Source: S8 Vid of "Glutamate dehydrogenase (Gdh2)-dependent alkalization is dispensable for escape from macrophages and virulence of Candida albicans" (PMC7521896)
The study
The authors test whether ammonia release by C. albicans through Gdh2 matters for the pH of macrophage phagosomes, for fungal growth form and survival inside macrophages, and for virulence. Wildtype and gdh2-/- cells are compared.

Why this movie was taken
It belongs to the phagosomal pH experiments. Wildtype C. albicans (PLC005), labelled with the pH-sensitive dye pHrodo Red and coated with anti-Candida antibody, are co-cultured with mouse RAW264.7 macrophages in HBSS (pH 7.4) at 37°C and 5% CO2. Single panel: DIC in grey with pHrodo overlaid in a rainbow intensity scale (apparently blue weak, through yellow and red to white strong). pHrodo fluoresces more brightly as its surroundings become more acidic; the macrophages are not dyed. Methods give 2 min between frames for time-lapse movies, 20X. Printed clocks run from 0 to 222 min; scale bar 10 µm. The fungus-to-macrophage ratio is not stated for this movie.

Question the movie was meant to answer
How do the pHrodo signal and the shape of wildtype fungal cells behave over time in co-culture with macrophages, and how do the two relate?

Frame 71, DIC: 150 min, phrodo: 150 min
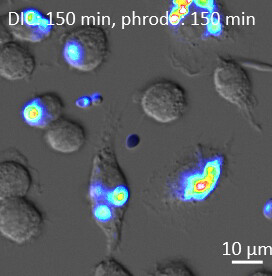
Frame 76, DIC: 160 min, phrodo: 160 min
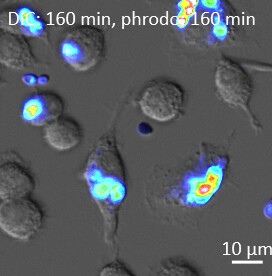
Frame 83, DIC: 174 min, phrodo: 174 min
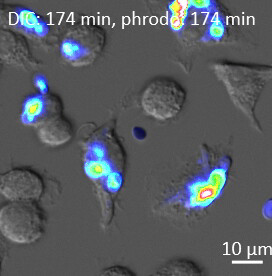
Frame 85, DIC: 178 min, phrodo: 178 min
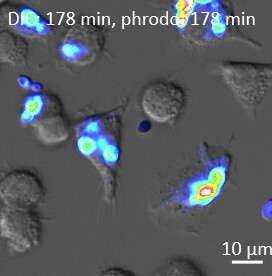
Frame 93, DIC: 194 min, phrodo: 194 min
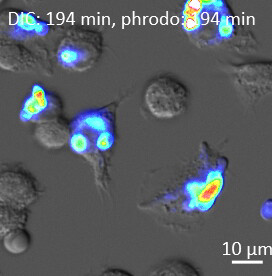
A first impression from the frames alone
Probable hyphae form and persist while the fungal bodies keep a strongly acidic signal. Frames: from about 142 min a narrow blunt rod, then a second lobe and an opposite extension, project from fungi whose cores stay among the brightest in the field to 222 min. Inference: filamentation can begin and continue for about 80 min without visible neutralisation, so ammonia-driven alkalinisation is probably not needed to start it. The outgrowths are unlabelled or weak, as expected for wall made after dyeing, so pH at the growing tip is not measured and could differ.

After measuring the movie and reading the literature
Engulfed yeast sprout while dye reads acid
In one macrophage followed here, swallowed yeasts grew short filaments while the acid-reporting dye on their bodies stayed bright, as the source paper itself reports from this movie.

What could not be tested comes first: there is no wall stain, membrane marker, ratiometric dye or raw intensity, so tip pH and a sealed phagosome are unknown.

In 1 of 1 macrophage followed, narrow blunt rods grow from a row of ingested Candida yeasts from about 142 min. The upper rod is clear by frame 70 and shows about 5 µm outside the overlay; a lobe grows beside it, and a lower-left extension reaches about 14 µm by frame 88. The cell's brightest pixels stay at hue rank 0.88-1.00, while a free yeast fades to about 0.22.

Several measurements go against the strong wording. The upper outgrowths collapse against the cell edge between frames 93 and 98, so only the lower-left one persists. Lengthening is visible for about 40 min, not 80. The red area drops from 73 to 12 px between frames 85 and 89 before partly recovering, and earlier brightening coincides with yeasts stacking.

The rods are most likely germ tubes: free fungi in the parent movie S6 make similar pale rods, with no yellow-or-brighter pixels in the two measured, and one gdh2-/- cell in S9 makes a rod over a bright core, later lost. S12 shows only a bright body with a faint streak in my view. The acid reading is helped by S8 Fig, which shows this same macrophage at 222 min and after ionophore, when its red and yellow core falls to cyan and blue-green. Two other white objects there hardly dim, and some ingested yeasts in S7 stay weak blue, so brightness is not a uniform reading of acid. The dye spans less than twofold from pH 4 to 8.

Seen: rods, and a retained bright signal in one cell. Inferred: that the rods are fungal and the signal is acid. Not testable in a wildtype movie: that ammonia is unnecessary; that rests on the paper's gdh2-/- data.

None of this is new. The movie's own legend is 'Hyphal induction in acidified phagosomes containing WT cells', and the Results heading says that hyphal growth initiates and is sustained in acid. Fig 6 plots both strains. Westman and colleagues reported initiation in acidic phagosomes, with later alkalinisation; Vylkova and Lorenz argued the opposite. S8 is a crop of S6, so that movie is no repeat. The collapse resembles published hyphal folding. The first reader described the movie well and arrived at the authors' own conclusion.

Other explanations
(1) Host processes (~8%): spikes and processes exist and the upper rods swing with the cell edge at frames 93-98; the S9 rod also shortens. Against: blunt, even width, steady for ~45 min (frames 70-93), similar to free hyphae. (2) Overlap, clumping or dye load as main cause of brightness (~12%): coincides with stacking; two white objects resist ionophore. Against: this cell does dim with ionophore. (3) Partial leak, or tip outside the acid space while the yeast end stays acid (~20%, overlaps the best reading; untested). (4) Bleaching or focus: free yeast fade and the frame 85-89 dip could be focus; either would lower the signal, not create it. (5) Germination begun before uptake (~3%): yeasts were inside ~60-140 min before rods with no tube visible; which yeast made which rod is not resolved.

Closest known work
Nearest: PMC7521896 (source, opened by keyword): same finding, from this same movie; nothing is left as new in the main claim. PMC6134096 (Westman 2018, opened by keyword): transition begins in acidic phagosomes by ratiometric pH, ammonia production too slow; differs in that pH later rises as hyphae distend the membrane. PMC3953444 (Vylkova and Lorenz 2014, opened by keyword): opposite claim, neutralisation triggers germination. PMC8053999 (Bain 2021, opened by keyword): macrophages, including RAW264.7, fold ingested hyphae; resembles the collapse at frames 93-98; pH dye use not checked. PMC10581180 (search listing only, not opened): Cx43 and hyphal folding.

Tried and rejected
S8 and S9 as the same footage: no. S8 matched into S6 at correlation 0.93, scale 0.76, same frame index, so S6 is not an independent repeat. Hand-picked points on the upper rod gave weak and variable blue (1-40 grey levels), which cannot give tip pH. Automatic S6 scale-bar reading failed and was not used. S12 as a clear repeat: withdrawn, since I saw only a faint streak. Folding as new: rejected, published.

